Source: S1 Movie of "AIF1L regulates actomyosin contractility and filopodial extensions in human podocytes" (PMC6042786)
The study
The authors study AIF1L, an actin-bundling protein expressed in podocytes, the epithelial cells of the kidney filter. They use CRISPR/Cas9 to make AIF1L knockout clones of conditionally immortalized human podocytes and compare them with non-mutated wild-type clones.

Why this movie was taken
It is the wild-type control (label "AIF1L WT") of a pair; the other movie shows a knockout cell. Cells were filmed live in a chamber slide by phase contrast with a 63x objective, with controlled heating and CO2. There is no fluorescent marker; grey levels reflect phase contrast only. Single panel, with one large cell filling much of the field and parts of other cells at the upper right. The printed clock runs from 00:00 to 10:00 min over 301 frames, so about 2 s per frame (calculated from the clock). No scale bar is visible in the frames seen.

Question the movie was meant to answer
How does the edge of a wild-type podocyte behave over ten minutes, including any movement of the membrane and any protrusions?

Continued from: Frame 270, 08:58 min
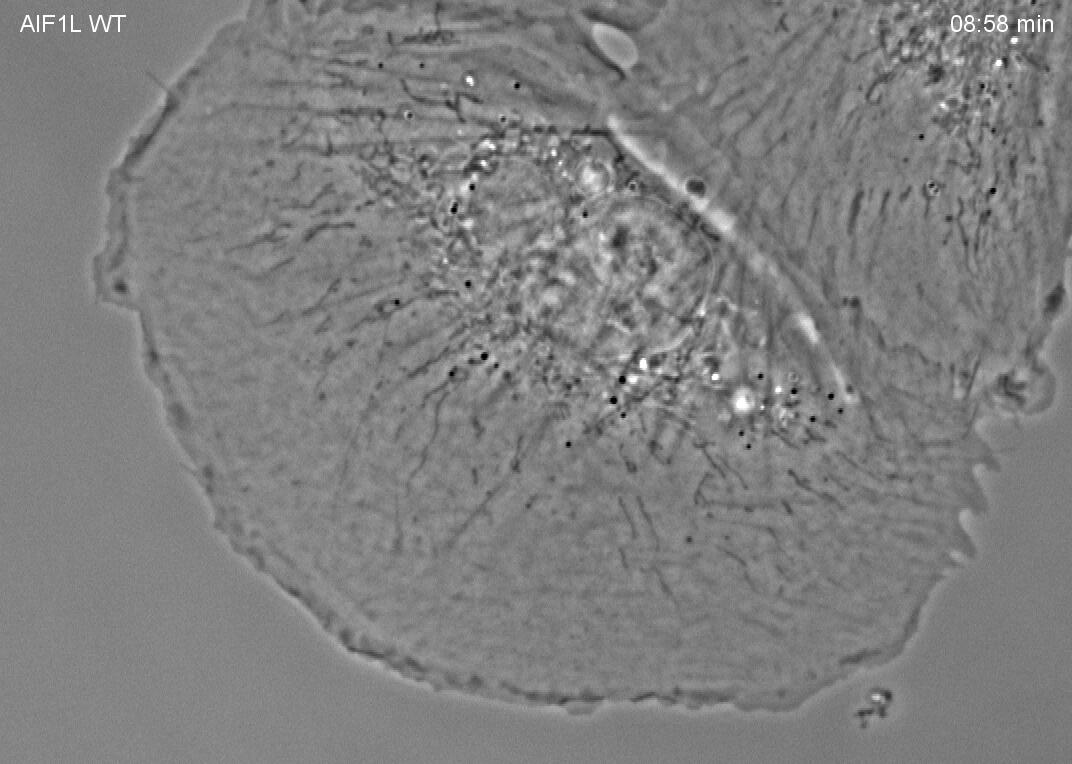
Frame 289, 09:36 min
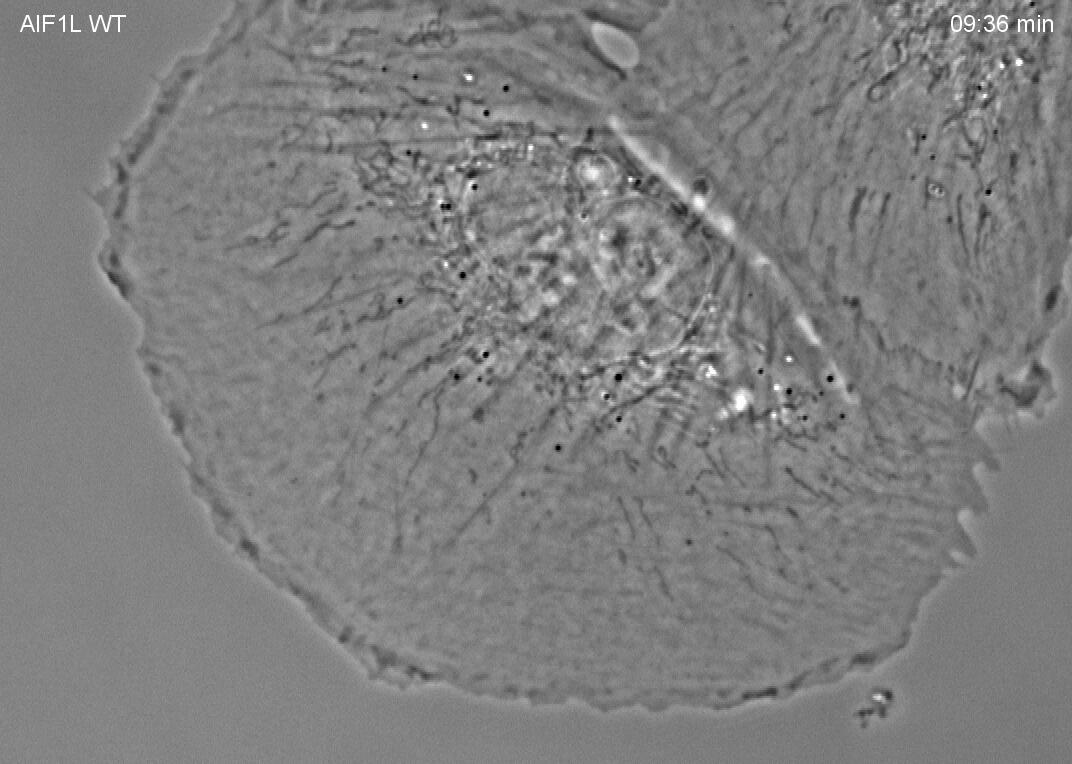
The podocyte folds up the squared lobe on its outer flank and restarts protrusion beside it. From about 09:06 the lobe draws in and condenses into a dense rim, exposing a thin spike that stays at one place while the margin recedes past it, then disappears by about 09:34. This suggests a short-lived retraction fibre, so the lobe probably built no lasting adhesions. From about 09:14, thin membrane just above it reaches out to a small point, while the tilted upper spike shrinks to a faint stub beside a broader, paler rim.

At the lower outer corner, a jagged, folded lip pushes onto bare substrate from about 09:22. The angular corner near the lower neighbour junction smooths instead, leaving a small point closer to the junction; the scalloped tips there still hold.

The neighbour's pale lobe collapses back into a dense clump. Ruffle refolding or bleb retraction would both fit.

The granule trio below the stationary nucleus loosens without dispersing. The contact ridge looks thinner and more beaded, possibly through focus.

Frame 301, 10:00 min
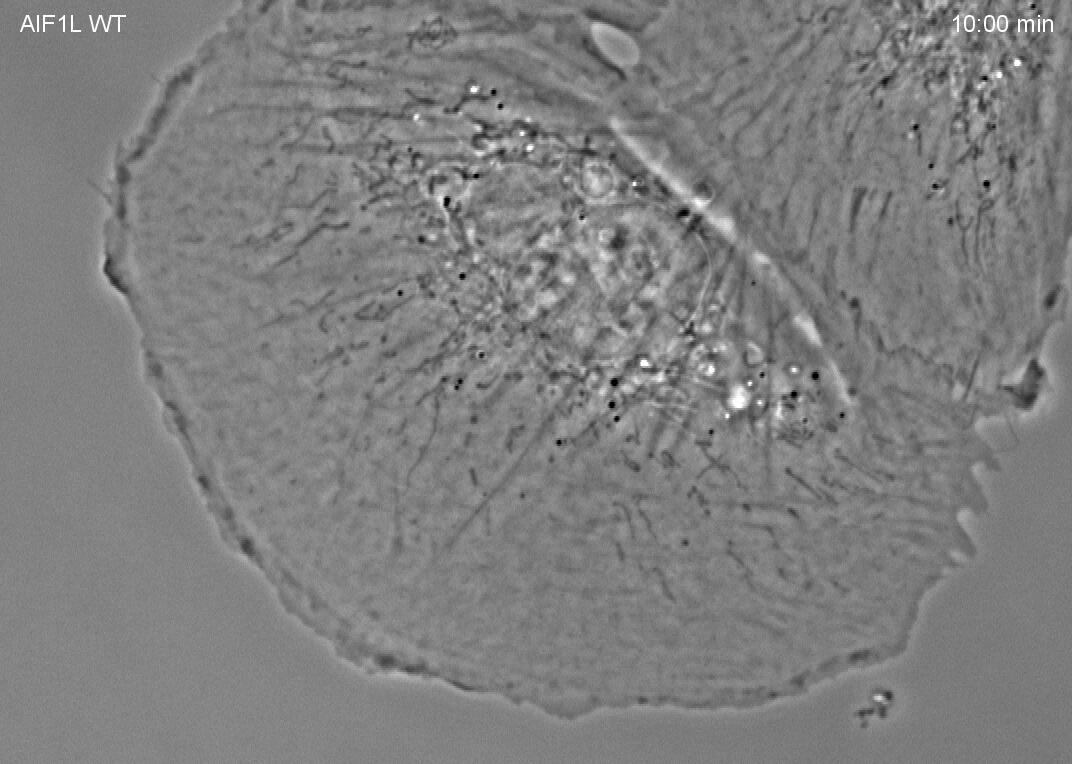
The podocyte ends the movie still cycling its edge, with protrusion at the lower outer corner flattening as a new lobe rises at the middle of the bottom margin. At that corner, the jagged lip spreads along the edge toward the flank while it flattens, and the part left behind becomes a dense, ruffle-like rim. Farther along the bottom a small, pale lobe reaches a blunt point over bare substrate by the end, probably through fresh actin assembly. On the outer flank, the recent pointed advance withdraws and leaves a thin spike exposed, favouring a retraction fibre; the dense fold below it persists.

The neighbour's clump condenses further, and a fine, curved thread appears beside it, possibly another retraction fibre.

Beneath the nucleus, the loosened granule trio closes into a row again, and two granules nearby come together by about 09:52. The fading nuclear outline is probably focus.

Over ten minutes this wild-type cell has shown constant, short-lived ruffles, lamellipodia and spikes around a largely unchanged footprint; AIF1L's contribution needs the knockout comparison.

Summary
This wild-type podocyte holds a broad, thin lamella attached to the substrate while continually rebuilding its margin. Pushing and pulling stay roughly balanced: the area behind the free edge grows by only about 2–3% in ten minutes, partly through an early gain along the lower outer margin (about 00:50–02:04), and the nuclear region hardly moves. In other spread cells, actin assembly drives such protrusion, while contractility and weak adhesion favour withdrawal; that probably applies here. Thin lips form at the upper outer corner (01:02, 03:28, 05:38) and mostly fold into dense, ruffle-like rim within about half a minute. Along the bottom, one lip peaks near 02:10, a second rises beside it by 02:30 and flattens by 03:00, and a pointed lobe appears by 04:32 and is gone by 05:00. Other protrusive steps travel sideways, in either direction. Fine spikes come and go; the long one on the outer flank withdraws to a stub near 03:10, regrows, and is lost by about 07:06. At 08:26 a folded ruffle restarts as a protrusion. Granules meet and part around the nucleus throughout.

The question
The movie answers clearly for this one cell: its edge is highly dynamic but makes little net advance. Ruffles, short-lived lamellipodia and fine spikes alternate between neighbouring stretches, as the 02:30, 05:00, 07:16 and 10:00 frames show against 00:00. Local advances typically last about 6–45 s (median near 20 s), the longest under two minutes; spikes last from seconds to about three and a half minutes. The nature of the protrusions is answered only in part, because phase contrast cannot firmly separate filopodia from retraction fibres, or show actin or adhesions. Speeds in micrometres are unavailable without a scale bar. AIF1L's role is not answered here; that needs the knockout movie and many cells.

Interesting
1. Protrusive steps travel along the bottom edge in both directions: toward the lower neighbour junction (00:00–00:52, 05:34–06:46) and toward the outer flank (03:28–04:04, 09:24–09:56). The first three move at similar speeds. They could be lateral waves of actin assembly, though retraction sweeping along behind is possible; sideways drift of filopodia is known in other cells (PMC2910478, PMC7296148). Confidence: high for the travel, low for the cause. Test: kymographs along the edge with LifeAct and an Arp2/3 inhibitor.

2. The scalloped margin near that junction looked stable between successive notes, but its notches deepen steadily from 00:00 to 10:00, and a new one opens by 04:00, while the tips hardly move. Adhesions may hold the tips while contractility slowly draws in the membrane between them; in other cells, inward-curved arcs between adhesions reflect myosin tension and elasticity (PMC8391736). Confidence: high for the deepening, moderate for the cause. Test: label paxillin and inhibit myosin II with a blebbistatin derivative suited to live imaging.

3. A small bright gap at the upper contact with neighbouring cells keeps its size until about 02:30, then widens into an oval that covers about twice the area by 06:14 and is wider still at 10:00. The cells may be locally pulling apart; a vacuole or focus drift could look similar. Confidence: high for the enlargement, low to moderate for the cause. Test: a membrane dye with a junction marker, imaged in z-stacks.

